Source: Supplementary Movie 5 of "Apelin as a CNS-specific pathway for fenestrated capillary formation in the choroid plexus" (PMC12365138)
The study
The authors use mutants, fluorescent reporter lines and live imaging in zebrafish larvae to test what Apelin signalling does in the formation of different types of brain blood vessel, including those of the choroid plexus, a structure that produces cerebrospinal fluid (CSF).

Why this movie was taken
It is the wild-type control for a CSF flow test; a companion movie shows an apln (Apelin ligand) mutant. Green fluorescent 1.75 µm carboxylate microspheres (about 2000 per larva) were injected into the hindbrain ventricle at 54 hours post fertilization (hpf), and the ventricle was filmed at 72 hpf on a fluorescence stereomicroscope. Green is the injected beads; no cells or vessels are labelled. Single panel. One image every 200 ms for about 2 min, played at 50 frames per second; the file has 600 frames, but only about half appear distinct. No clock is printed, and orientation is not stated. Scale bar 25 µm.

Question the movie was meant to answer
Do the microspheres in the hindbrain ventricle of a wild-type larva move, and if so, where and how?

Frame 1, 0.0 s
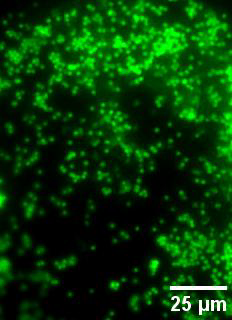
The hindbrain ventricle is a CSF-filled cavity lined by neuroepithelial cells and roofed by a thin epithelium, part of which forms the choroid plexus with its associated vessels. The plexus epithelium produces CSF. In other zebrafish work, motile cilia on the roof and plexus drive local, directed currents, while the heartbeat adds a back-and-forth pulsation and body movements stir the fluid further. None of these cells is labelled here. The injected microspheres are passive tracers, so a free bead will report the fluid around it, whereas one stuck to the wall will not. This wild-type larva sets the normal flow against which the apln mutant is judged. At 200 ms per image, bead drift can be followed, but individual cilia beats cannot.

Eighteen hours after injection, the beads are unevenly spread: dense aggregates fill one side and edge of the field, while single beads and short chains are scattered through sparser regions. The aggregates have probably settled on or stuck to the ventricular lining, or been taken up by phagocytes; the isolated beads are better candidates for suspension in CSF. Blurred clumps probably lie at other depths. One still image cannot show which beads move, so flow remains untested.

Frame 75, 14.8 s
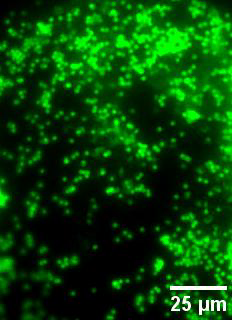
CSF turns in a tight loop just beside the tip of the central cluster, while most beads stay attached to something fixed. At about 1 s a bead leaves the row at the foot of the dark gap, travels away from the gap by about 5 µm in 1 s, and swings round to a neighbouring column by 2.6 s. A bead then climbs that column back to the row by about 5 s, and the outward run repeats at 5.2–6 s. The loop is only about 5 µm across. Brownian motion would move a free 1.75 µm bead about 1 µm in 1 s, so flow is carrying these beads, although I cannot be sure one bead makes the whole circuit where they crowd together.

Elsewhere the change is slower. A ring of beads on the near side keeps its outline for about 5 s, then breaks up into short rows and scattered beads, and beads beside the bright clump across the gap keep changing arrangement. Diffusion could explain much of that. The dense aggregates and most peripheral beads shift together by about 1.5 µm, which is drift of the larva or stage. I earlier favoured isolated beads as the suspended ones, but many of them are immobile here: location predicts movement better than isolation. Cilia could drive so small an eddy, but they are not imaged.

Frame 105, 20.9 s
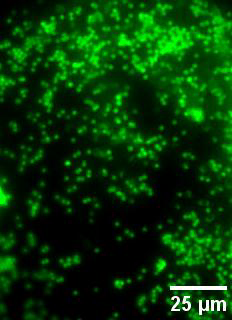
CSF is now carrying beads in two places. Beside the dark central gap, a small group near the dense aggregate travels along the gap's margin toward the central cluster, covering about 7 µm in 6 s. It stays together, stretches into a row and moves fastest in the last 2 to 3 s. A free bead would diffuse only 2 to 3 µm in that time, and neighbours would scatter; a crawling phagocyte would probably be several times slower.

The faster run is at the near-side cluster. From about 16.3 s one or two beads slip out of it and cover about 5 µm in 0.8 s, then turn and creep another 4 µm before stopping beside a faint pair of beads by about 19.5 s. Diffusion would give about 1 µm in the first 0.8 s, so this cluster sheds beads into moving CSF.

Across the gap, a few beads move a shorter distance toward the bright clump, which lengthens and then compacts. Faint curved streaks behind the travelling group suggest a local eddy there too, though its full circuit is not visible. Aggregates and peripheral beads again shift together by less than 1 µm, so body movement is not the cause. Steady net transport probably reflects cilia more than back-and-forth heartbeat pulsation, but neither is imaged here.

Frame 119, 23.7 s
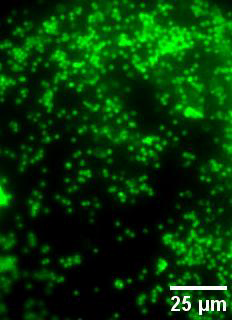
CSF beside the dark gap keeps carrying the travelling beads, but their path has turned. The group now drifts away from the gap's margin into the neighbouring bead field, about 3 to 4 µm in under 3 s, at roughly its earlier average speed, then slows near the end. As it goes it opens from a tight row into a loose rosette. Neighbouring beads separating while the group drifts is what sheared, curving flow would do, so this modestly supports a local eddy here, though no bead of this group has completed a circuit. My earlier "toward the central cluster" described only that first leg.

In the central cluster, a row of beads closes into a compact clump, and a single bead creeps out of it into the space at the gap's foot. Across the gap, the bright clump becomes elongated within about 0.6 s while barely shifting, probably because an aggregate is tumbling or tethered in moving CSF; a phagocyte would rarely reshape so fast. Most other beads stay put, so transport remains confined to the middle of the ventricle. What drives it is still not visible.

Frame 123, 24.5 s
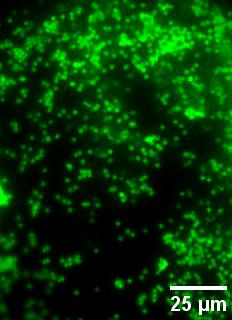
CSF sends a single free bead into the space at the foot of the dark gap. The bead barely moves for the first 0.2 s, then accelerates between neighbours that stay put. It covers about 6 µm in all, at 7 to 8 µm/s on average, which is far faster than a crawling phagocyte. It first heads toward the bright clump, then swings sharply outward and passes beneath it, covering about 3 µm in the last 0.2 s (about 15 µm/s). Diffusion would give only about 1 µm in the whole time, so flow is moving it. The motionless neighbours are probably stuck or at another depth.

A path that turns this sharply within a few micrometres fits a small eddy better than a stream running to the clump. At this age the heart typically beats two to three times a second, too fast for these images to follow each beat, so a pulse could contribute to the fastest step. Simple back-and-forth pulsation would not by itself bend the path, which favours cilia, still unseen.

The clump changes from a wedge to a rounded head with a narrow tail without travelling, as expected of a tethered aggregate turning or its loose beads shifting. The earlier travelling group is nearly still, so transport is intermittent as well as local.

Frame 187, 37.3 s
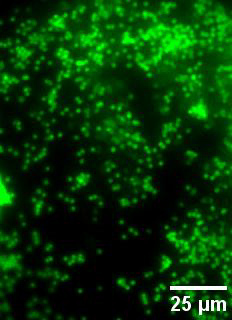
CSF at the foot of the dark gap is circulating. The single bead that swung outward turns back within 0.4 s, returns along the side away from the gap, and rises again near where it started, closing a loop about 5 µm across in roughly 3 s before stopping beside a fixed bead. It overlaps fixed beads on the way, so a swap of identity is possible, but the path bends the same way throughout.

A clump of beads is then drawn out of the central cluster along the outward limb of this loop. It first reshapes with little travel, then unpacks into a row along the gap's foot, mostly in the last 4 s. Its middle advances roughly 10 µm in 13 s, about a tenth of the single bead's speed, so tethering or drag near the lining probably slows it. A clump diffuses less than this, and its separation into individual beads argues against one crawling phagocyte.

The near-side cluster shows the same turning. Between about 31.5 and 33 s the beads docked beside the faint pair move back into the cluster; at about 34 s a bright spot leaves its other side and returns to the dock by 36 s. The cluster itself stretches into a chain and then rounds up almost in place. Most other beads share only about 1.5 µm of drift. These closed paths now support local eddies. Cilia remain an inference.

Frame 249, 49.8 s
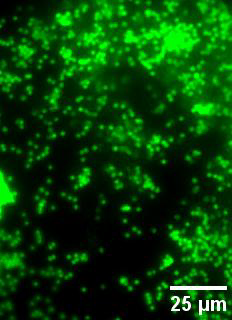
CSF has carried the unpacked clump the rest of the way to the bright clump across the gap. It moves about 10 µm in the first 3 s, more than half of it in a burst of about 1.2 s at roughly 5 µm/s, then nearly stops beside the bright clump. This abrupt start and stop suggests it broke free of something and was then caught again, though a surge of flow could do the same. On the way it bunches into a wedge, then rounds up, while the bright clump turns from a wedge into a bar almost in place.

As the clump passes, one bead peels off its tip and repeats the earlier loop: it swings outward by 38.5 s, comes back along the side away from the gap by about 39.7 s, and a bead then creeps up toward the start. The same turn by a second bead supports a standing eddy at the gap's foot. At the near-side cluster, the docked beads again move back into the cluster between about 42 and 43.5 s.

From about 44 s, a second group leaves the central cluster for the foot of the gap, covering roughly 6 µm at about 1 µm/s and packing into a rosette. Beads along the gap's far side share only the general drift of under 2 µm, so the flow turns within a few micrometres of the foot rather than around the whole gap. Cilia are a probable driver but unseen.

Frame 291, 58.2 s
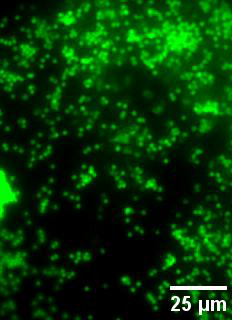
CSF is now drawing out the second bead group much as it did the first: the rosette at the foot of the dark gap loosens into a chain that bends toward the bright clump. The group's middle advances only about 4 to 5 µm in 8 s, roughly half its earlier speed, and at least 1 µm of that is shared drift. Uneven drag, with trailing beads probably held while leading ones are pulled, would unpack a clump this way. Diffusion over this distance is less easily excluded, but the repeated direction still favours flow.

Beads above the bright clump, on the gap's far side, also spread from a compact cluster into a row and outward arc. My last note's statement that beads there share only drift no longer holds, though this rearrangement traces no return path. The near-side cluster and bright clump keep reshaping almost in place, as tethered aggregates would, while part of the central cluster gathers into a wedge. No bead makes a long run, so transport remains slow and local, and its driver unseen.

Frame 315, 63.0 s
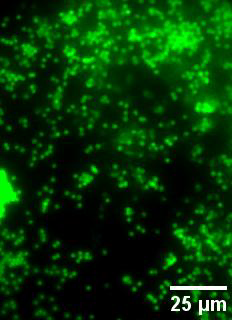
CSF pulls the leading few beads off the chain at the foot of the dark gap and carries them to the dim clump beside the bright one. The beads hardly move for the first 0.8 s, then cover about 4 µm in the next 0.8 s (roughly 5 µm/s). They slow and merge with the clump by about 61.4 s, after some 10 µm in all. Diffusion would give about 2 µm, so flow now clearly explains this route, which I had left less certain for this group.

The rest of the chain stays in place, which fits release of a weakly held leading end better than a surge moving everything. One or two other beads then appear on the same path but creep, so flow probably differs with depth or time.

The central wedge loosens into a rounder patch, and beads above the bright clump curl into a partial ring and reopen, while most others stay put. No return path is visible, and cilia remain a guess.

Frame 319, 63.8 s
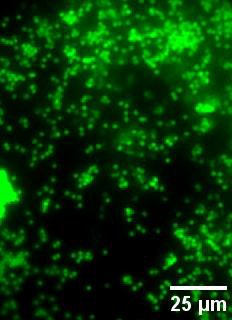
CSF carries no bead on a visible run during this 0.8 s. Earlier fast runs covered 4 to 6 µm in the same time and would have stood out here, so the pause supports intermittent transport rather than a steady stream. Beads around the dark central gap and in the peripheral aggregates keep their spacing, with only a tiny shared shift. The brief brightening affects the whole field and then reverses, so it does not mean beads were gathering or coming into view.

The clearest local change is in the near-side cluster, which closes the space to an outlying bead and draws out into a slanting row, mostly in the first 0.2 s. Loosely held beads pulled by CSF could do this. The shift is only about 1 µm, though, which Brownian motion could also produce in this time, so it adds no evidence for directed flow. The cilia or pulsation behind the earlier runs remain unseen.

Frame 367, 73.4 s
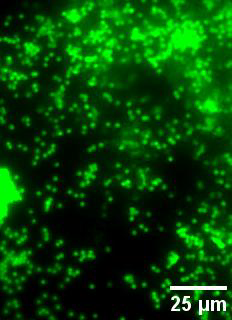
CSF stays almost quiet until about 67 s, then beads start moving at two of the places that moved before. At about 68.6 s the near-side cluster sheds a bright spot, probably a pair of beads, which covers about 4 µm in 0.6 s and then creeps on toward its neighbours, while the rest of the cluster loosens. Diffusion would give less than 1 µm in that time.

At the foot of the dark gap, the rosette opens into a bent chain and the eddy becomes active from about 71 s. A bead leaves the chain toward the bright clump and swings past a fixed bead toward the dim clump; by about 72.3 s a bead is back at the foot along the side away from the gap and rises again. A second, tighter turn follows within about a second. I cannot always tell which bead is which as they pass the dim clump and the fixed beads, but every fast step near this spot turns the same way as the earlier loops, which back-and-forth heartbeat pulsation alone would not give.

The bright clump turns from a compact bar into a wedge with a diffuse edge; a slight tilt or focus shift could explain its blurring. Most beads share only about 1 µm of drift, as expected if stuck to the lining. Cilia would suit a persistent eddy of this kind, but neither cilia nor heartbeat is imaged.

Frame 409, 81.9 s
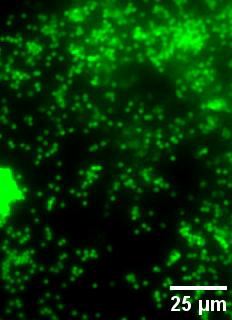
CSF keeps turning at the foot of the dark gap, and the return limb of the eddy is now the clearest part. From about 78 s a bead reaches the foot along the side away from the gap, rises past the fixed beads and reaches the gap side by 78.9 s. A second bead is drawn in from the dim clump right behind it and has risen by about 79.9 s. Each leg is about 5 µm in a second or less, several times what diffusion would give, and about four in five fast steps around this spot turn the same way as before. Beads therefore travel both to and from the far side, so this is recirculation and not delivery in one direction.

On the far side, the bright clump flattens and draws out into a bar pointing away from the gap by 76.3 s, stays long until about 79 s, then partly shortens. Just above it, beads bunch into a row by 77.7 s, then loosen into a rounder patch. Local shear on weakly held beads could do this, though tumbling or Brownian rearrangement could contribute.

The chain at the gap's foot itself holds its place, as tethered beads would beside moving fluid. The near-side cluster bends into a hook almost in place, and most other beads share about 1 µm of drift. What drives the eddy remains unseen.

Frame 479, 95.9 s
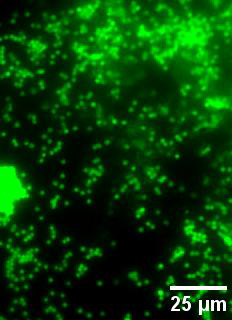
CSF circulates repeatedly between the foot of the dark gap and the dim clump below the bright one. At 84.3–85.5 s a bead crosses outward along the gap side and fades into the dim clump. At 87.3–88.1 s a bead is drawn back out of that clump to the foot along the opposite side, then rises to the gap side by about 88.7 s, completing the pattern of a circuit even if the bead leaving the clump is not the one that entered. From about 94.7 s more beads arc outward, and at 95.9 s the dim clump puts out a tail toward the foot on the return side. The tail appears within 0.2 s on that side, so it is probably a bead starting back, not one arriving.

About 85% of the fast steps around this spot turn the same way. That makes a small, persistent eddy more likely than isolated surges, with beads visiting it from time to time.

Above the bright clump, the rounded patch loosens, then draws into a row pointing toward that clump, while the bright clump shortens and lengthens almost in place. The near-side cluster opens from a slanting row into a looser, rounder group. Slow shear or Brownian rearrangement could explain both. Most beads share about 2 µm of drift. Cilia could sustain the eddy but are not imaged.

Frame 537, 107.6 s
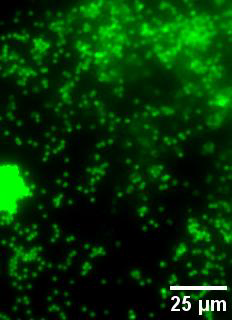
CSF carries one more bead around the eddy at the foot of the dark gap, then the spot falls nearly quiet. The tail on the dim clump detaches as a bead, which reaches the foot along the return side by about 96.5 s and rises toward the gap side by about 98 s. This is the same inward and upward path as before and shows that the tail was a bead leaving the clump. The clump itself ends as a rounder patch. The bright clump stays a bar until about 100 s, then rounds up by 103.7 s almost in place, as a tethered aggregate might.

Near the gap's foot, a few beads line up in a short row around 101.7 to 103.7 s. The row then breaks up, one bead closing on its neighbour by about 105 s while the others fade, probably leaving focus. In the central cluster, small groups draw out slightly, while the chain at the foot barely changes. Over several seconds, Brownian motion could explain these slower shifts.

Most beads share under 2 µm of drift. Either the eddy weakens or, just as likely, few loose beads are left within it and in focus to report it. Its driver is still unseen.

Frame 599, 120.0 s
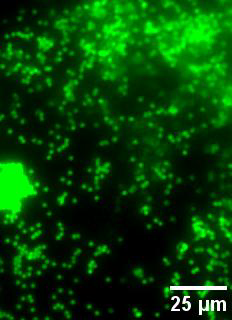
CSF drives no visible long run in these last 12 s, so the recording ends in a quiet phase, with almost no fast steps left at the foot of the dark gap. The near-side cluster reshapes almost in place: its upper end extends, a bead or two briefly stand apart around 115.8 s, then the beads regroup into a compact, upright branch by 120 s. Across the dark gap, the rounded bright clump loosens and the beads below it swing from a slanting arrangement into an upright row. Shear on tethered beads or Brownian motion, which could move a free bead 3 to 4 µm here, would explain both.

One clump beyond the gap's foot keeps turning between a bar and a rounder patch without travelling, so loosely held beads are not confined to the eddy. Most others, including those around the large aggregate, share only about 2 µm of drift.

Overall, this wild-type ventricle shows brief runs in tight loops a few micrometres across. They recur at the gap's foot and occur at the near-side cluster and beside the central cluster, among mostly immobile beads. A steady rotational sense fits cilia better than simple heartbeat pulsation, but neither is imaged.

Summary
Choroid plexus epithelium produces CSF in the hindbrain ventricle. In other zebrafish work, motile cilia set up rotating flow and the heartbeat adds pulsation [PMC12344991]. Beads report that movement only where they are free. Here, 18 hours after injection, most are in aggregates or fixed patterns, probably stuck to the lining or held by phagocytes.

CSF transport appears as brief runs in tight loops about 5 µm across. Beads circle beside the tip of the central cluster at 1–6 s. The near-side cluster sheds beads at 16–19 s, takes them back and sheds again at 31–36 s, takes them back at 42–43.5 s and sheds once more near 68.6 s. The foot of the dark gap is the most active spot: one bead loops there in about 3 s from 24 s, a second repeats the turn at 37.5–41 s, and further passes follow at 71–73, 78–80, 84–89 and 94–98 s. Beads move outward along the gap side and return along the other side. Clumps also travel out along this route at 33–41 s and 59–61 s. A small group moves beside the gap at 15–24 s. Between runs, clusters mostly reshape nearly in place, which shear or Brownian motion could explain.

The attached beads share a drift of about 0.1–2 µm per interval, adding up to about 15 µm by 120 s. This carries the large aggregate into view, so it did not grow.

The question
Partly answered. Some microspheres move in this wild-type ventricle, but most show only the shared drift. The moving ones make runs of about 5 µm at typically 3–11 µm/s, far beyond diffusion. At the gap's foot about 85% of fast steps turn in one sense, a bias lost when the images are put in random order, so the flow there is a small eddy. It is visible only intermittently, perhaps because few loose beads enter it. No long stream across the ventricle is seen. The stills at 0, 58.2 and 120 s show the persistent bead patterns and total drift, but not the fast runs. Cilia and heartbeat are not imaged, and one larva alone cannot show whether Apelin matters.

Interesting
1. Repeated loops with one rotational sense suggest a patch of motile cilia, or even a single cilium, stirring a few micrometres of CSF. I am confident of the turning, unsure of the driver: in a 2-day zebrafish model, vortices needed cilia, but heartbeat dominated flow in the hindbrain ventricle [PMC12344991]. Test: fresh beads with high-speed imaging of labelled cilia, in cilia mutants and during brief cardiac arrest.

2. Clusters become rows, rosettes and wedges while barely travelling, and shed beads that can come back. Beads may be loosely tethered to the lining or mucus-like material, or carried by phagocytes. The reshaping is clear; tethering is a guess, and the fast changes argue against crawling cells. Test: macrophage and ventricular-lining reporters, with fixed beads as a control.

3. Attached beads across the field drift by nearly the same amount and direction, while the upper aggregates blur. Movement of the whole larva or stage, with a slight tilt, explains this better than deformation of the ventricle. I am confident of the shared drift, less sure of the tilt. Test: volumetric imaging with labelled neuroepithelium and skin landmarks.

